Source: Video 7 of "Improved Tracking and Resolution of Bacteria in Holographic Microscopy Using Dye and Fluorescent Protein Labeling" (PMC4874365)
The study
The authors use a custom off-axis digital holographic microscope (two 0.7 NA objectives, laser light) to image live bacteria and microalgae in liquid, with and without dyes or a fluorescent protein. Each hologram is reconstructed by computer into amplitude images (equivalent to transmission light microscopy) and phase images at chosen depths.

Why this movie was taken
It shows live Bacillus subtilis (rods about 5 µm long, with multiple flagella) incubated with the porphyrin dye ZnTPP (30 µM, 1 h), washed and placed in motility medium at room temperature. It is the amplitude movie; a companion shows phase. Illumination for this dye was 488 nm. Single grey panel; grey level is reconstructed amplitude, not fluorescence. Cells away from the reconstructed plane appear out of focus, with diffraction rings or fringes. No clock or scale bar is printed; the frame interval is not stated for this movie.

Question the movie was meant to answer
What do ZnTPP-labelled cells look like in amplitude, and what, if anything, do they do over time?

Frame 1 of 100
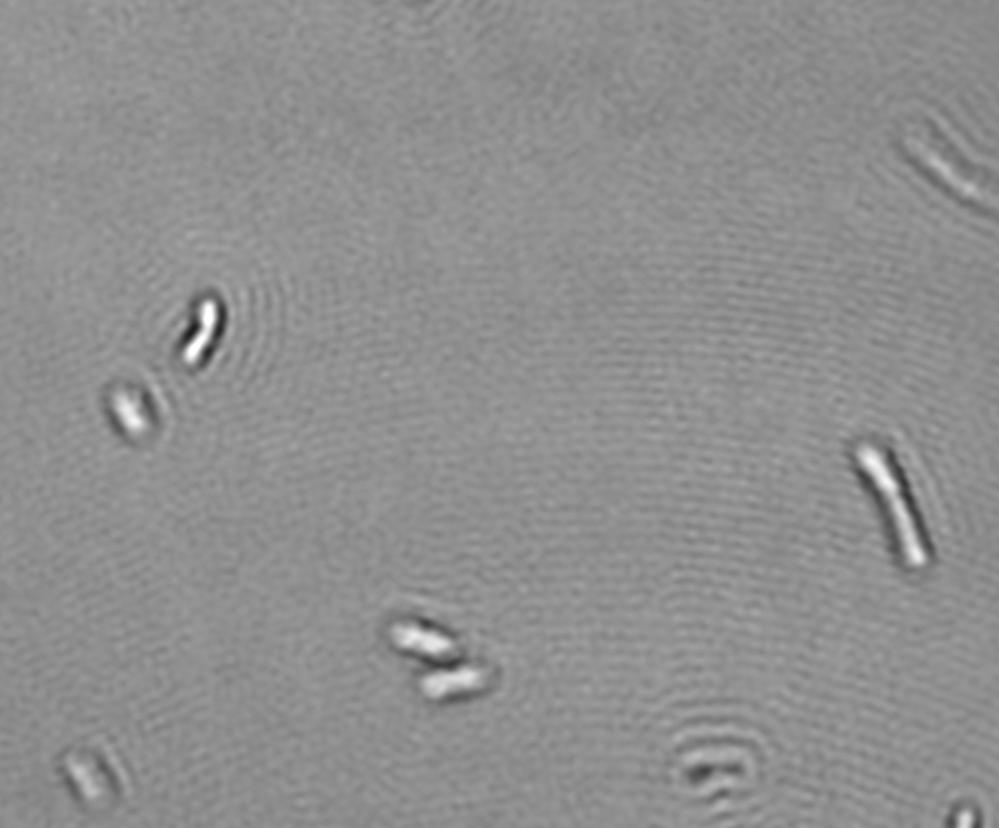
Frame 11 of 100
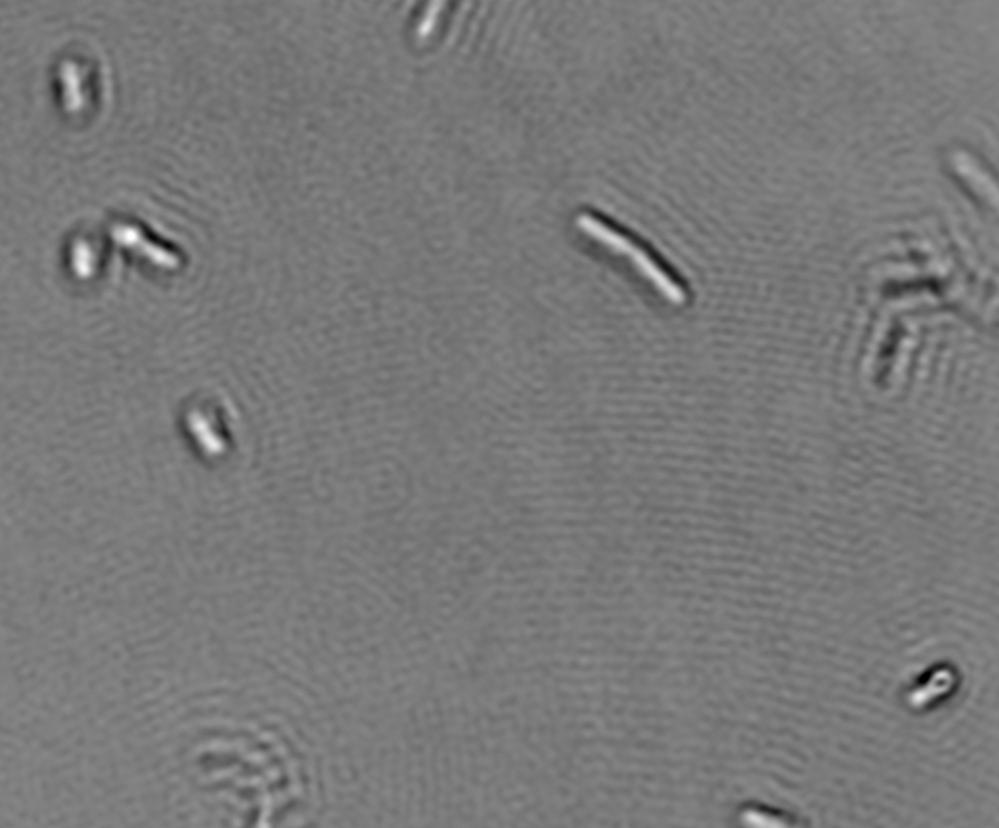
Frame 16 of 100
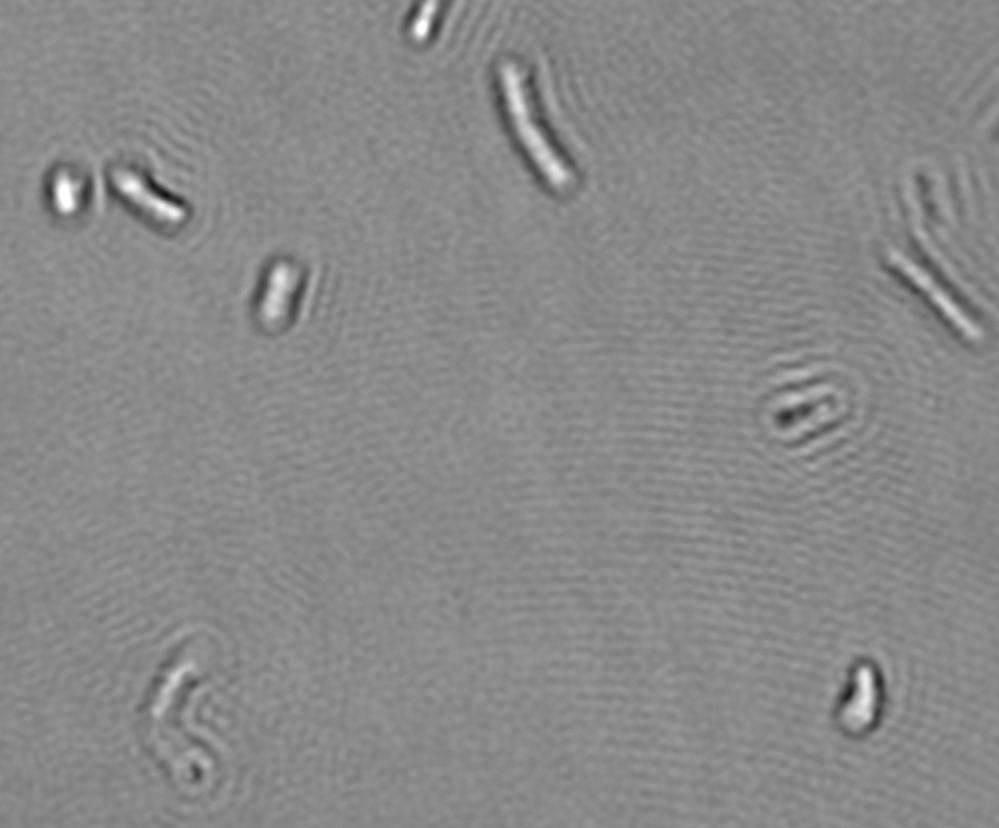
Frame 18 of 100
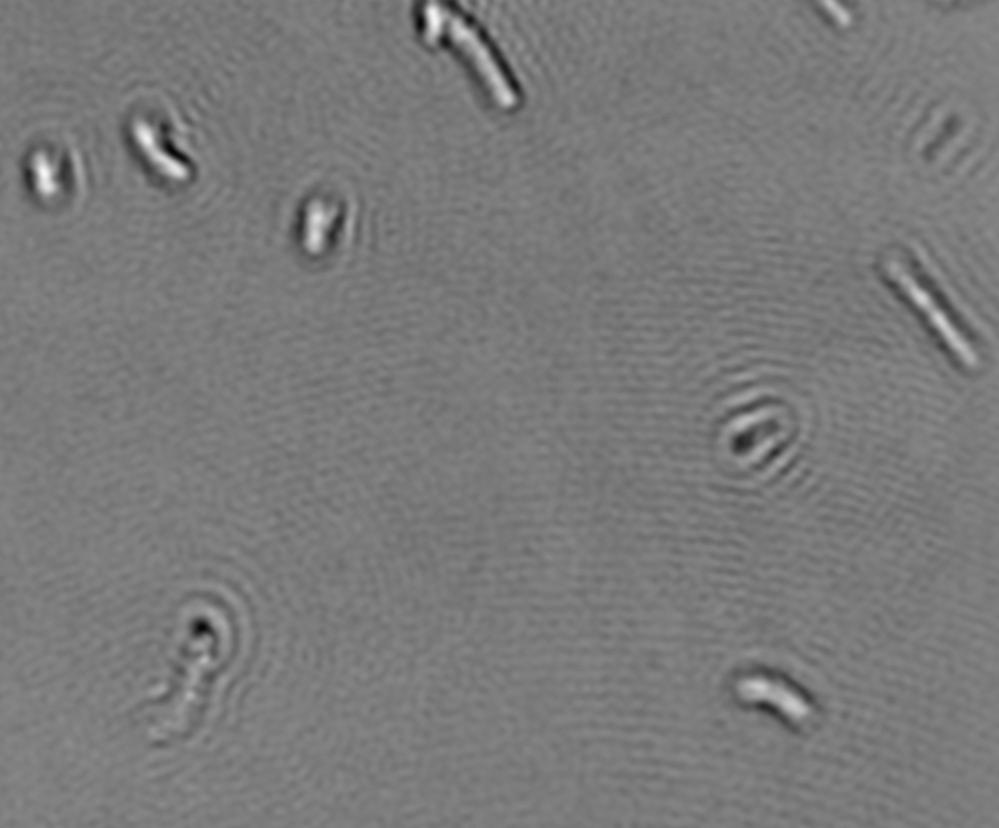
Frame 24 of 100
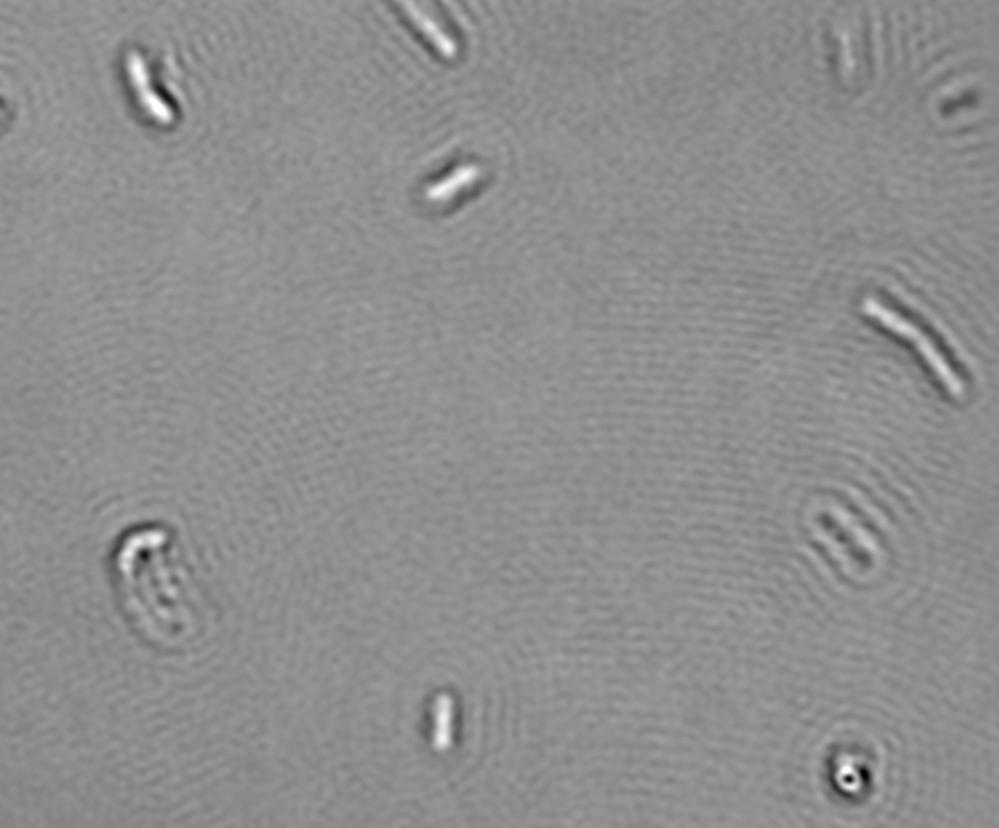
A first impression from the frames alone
One short rod follows a single large arc, turning clockwise by well over a quarter turn. Frames: the notes treat this as several cells or runs, but the sampled positions join into one smooth track. The rod leaves its partner, rises past the kinked cell, turns over the top of the field, and descends past the hinged rod. Its overall heading keeps turning the same way, with a body wobble on top. Known: body and bundle counter-rotation beside a wall gives arcs of fixed handedness. Inference: the cell may have stayed near one wall for about half the movie with no reorienting tumble, which would be a long smooth run after dye and light. Identity is inferred across unsampled frames.

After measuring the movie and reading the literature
One bacterium swims a smooth, over-half-turn arc
One dyed Bacillus subtilis cell swam in a single long, wobbling, clockwise curve with no tumble visible at this frame rate; swimming beside a glass wall, a well-known cause of such curves, is the likeliest reason but could not be tested here.

What could not be tested comes first. Height and wall distance need the original holograms, which are not available; there is no usable unlabelled control and no smooth-swimming mutant. The one test of the wall idea that could be run, handedness by focal layer, leans the right way but is not significant.

What is seen is one cell in one recording. The file holds 73 distinct images among 100 frames. A short rod can be followed in every distinct image until it crosses the right edge at frames 45-48. An unseeded tracker links it over frames 2-39, and the companion phase movie, the same recording with a shifted view, agrees in frames 7-14. The first reader's joining of the pieces was right, and the arc is larger than claimed: 196 degrees net.

Heading drifts clockwise by 6.7 degrees per image, with a 23-degree wobble of about six images on top; body angle follows the same terms. Averaged over the wobble, all 27 overlapping steps turn clockwise. No single turn exceeds 39 degrees. A tumble shorter than a frame cannot be ruled out, and the wobble period may be aliased. A sign-flip test on raw turns is not significant (p = 0.05-0.15).

A nearby wall is the likeliest cause, at about 0.6. The rod keeps a bright core with dark flanks in 33 of 33 measured images, though the core slowly narrows, so its height changed somewhat. The rod starting beside it also curves clockwise. Among hand-picked companion tracks, 4 of 5 hollow-looking cells curve clockwise, one of them weakly, and 3 of 3 solid-looking cells curve the other way. Against this, one hollow cell does not curve, and solid cell A turns mostly in one abrupt event, with only -2.5 degrees per image afterwards. The split gives p = 0.14, or 0.40 without the two weakest cells. An asymmetric cell curving without a wall remains possible.

Any dye or light effect on run length is untested; walls alone lengthen runs in E. coli.

The source paper says only that labelled cells 'showed normal motility', and Figures 2, 5 and 6 are stills or spectra. The nearest opened paper, PMC4438609, describes clockwise circles of E. coli beside a wall, and holographic B. subtilis tracks that circle in bulk are published. What remains new is one example: real, not reported in the paper, and ordinary.

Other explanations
1. Identity swap or several runs joined, 2%: against, every distinct frame shows the rod, even steps, unseeded tracker for frames 2-39, companion for frames 7-14.
2. Asymmetric body or bundle curving a cell away from any wall, 25%: for, drift as steady as seen, mixed handedness between cells, one hollow rod that does not curve. Against, thin focal layer and the leaning of handedness by layer. Not excluded.
3. Chance (rotational diffusion, small tumbles), 12%: for, sign-flip p = 0.05-0.15 and p = 0.013 for a high diffusion constant of 0.2 rad2/s. Against, p = 5e-4 at 0.1 and 5e-6 at 0.06, assuming 7 frames/s, and the fit to drift plus wobble.
4. Flow or stage drift, 1%: against, fixed specks do not move and cells move in all directions.
5. Dye or light lengthened the run: untested, no control. About 4.7 s of running (if 7 frames/s) needs no such cause; E. coli mean near-wall run time is 1.94 +- 1.96 s, so this run is longer than average but within its spread.
The first four and the wall (0.6) sum to one; the fifth concerns run length, not curvature.

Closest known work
Nearest: PMC4438609 (opened): non-tumbling E. coli swim clockwise circles beside a no-slip wall; experimental radii about 10-50 um, cited from Lauga et al. 2006 (not opened). Same: steady arc with body wobble, comparable radius if the scale is right. Differs: E. coli, simulation, known wall.
PMC9069135 (passages opened): holographic B. subtilis tracks in a 1 mm chamber, including helical, long straight, circling and run-and-tumble. Same species and method; differs in being away from walls.
PMC5082759 (passages opened): holographic E. coli circling near a wall, with wall suppression of tumbles (citing Molaei et al., not opened).
PMC12442700 (passages opened): E. coli clockwise circles at a surface until the next tumble.
What is left as new: only one resolved example in ZnTPP-labelled B. subtilis, with wall distance unknown.

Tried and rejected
Correction: in a check the track labelled 'A cont' (-4.8 +- 1.4) is not cell A; a check places A at 228,269 px and the tracked rod at 345,267 px in frame 60. It is another rod, of unmeasured focal class, and is left out of all counts. The stricter tracker of a check broke most tracks on the wobble and was not used. Several a check tracks in crowded corners or on fixed specks mix objects and were ignored. In a check, T is the second hollow rod and Tt is the target. Step sizes in checks divide or weight skipped images and were not used. The partner's phase class was not measured, so it is outside the 5-against-3 count. The tracks in a check were hand-picked, not a full census. Absolute radius, speed and duration rest on an unstated scale and frame rate.

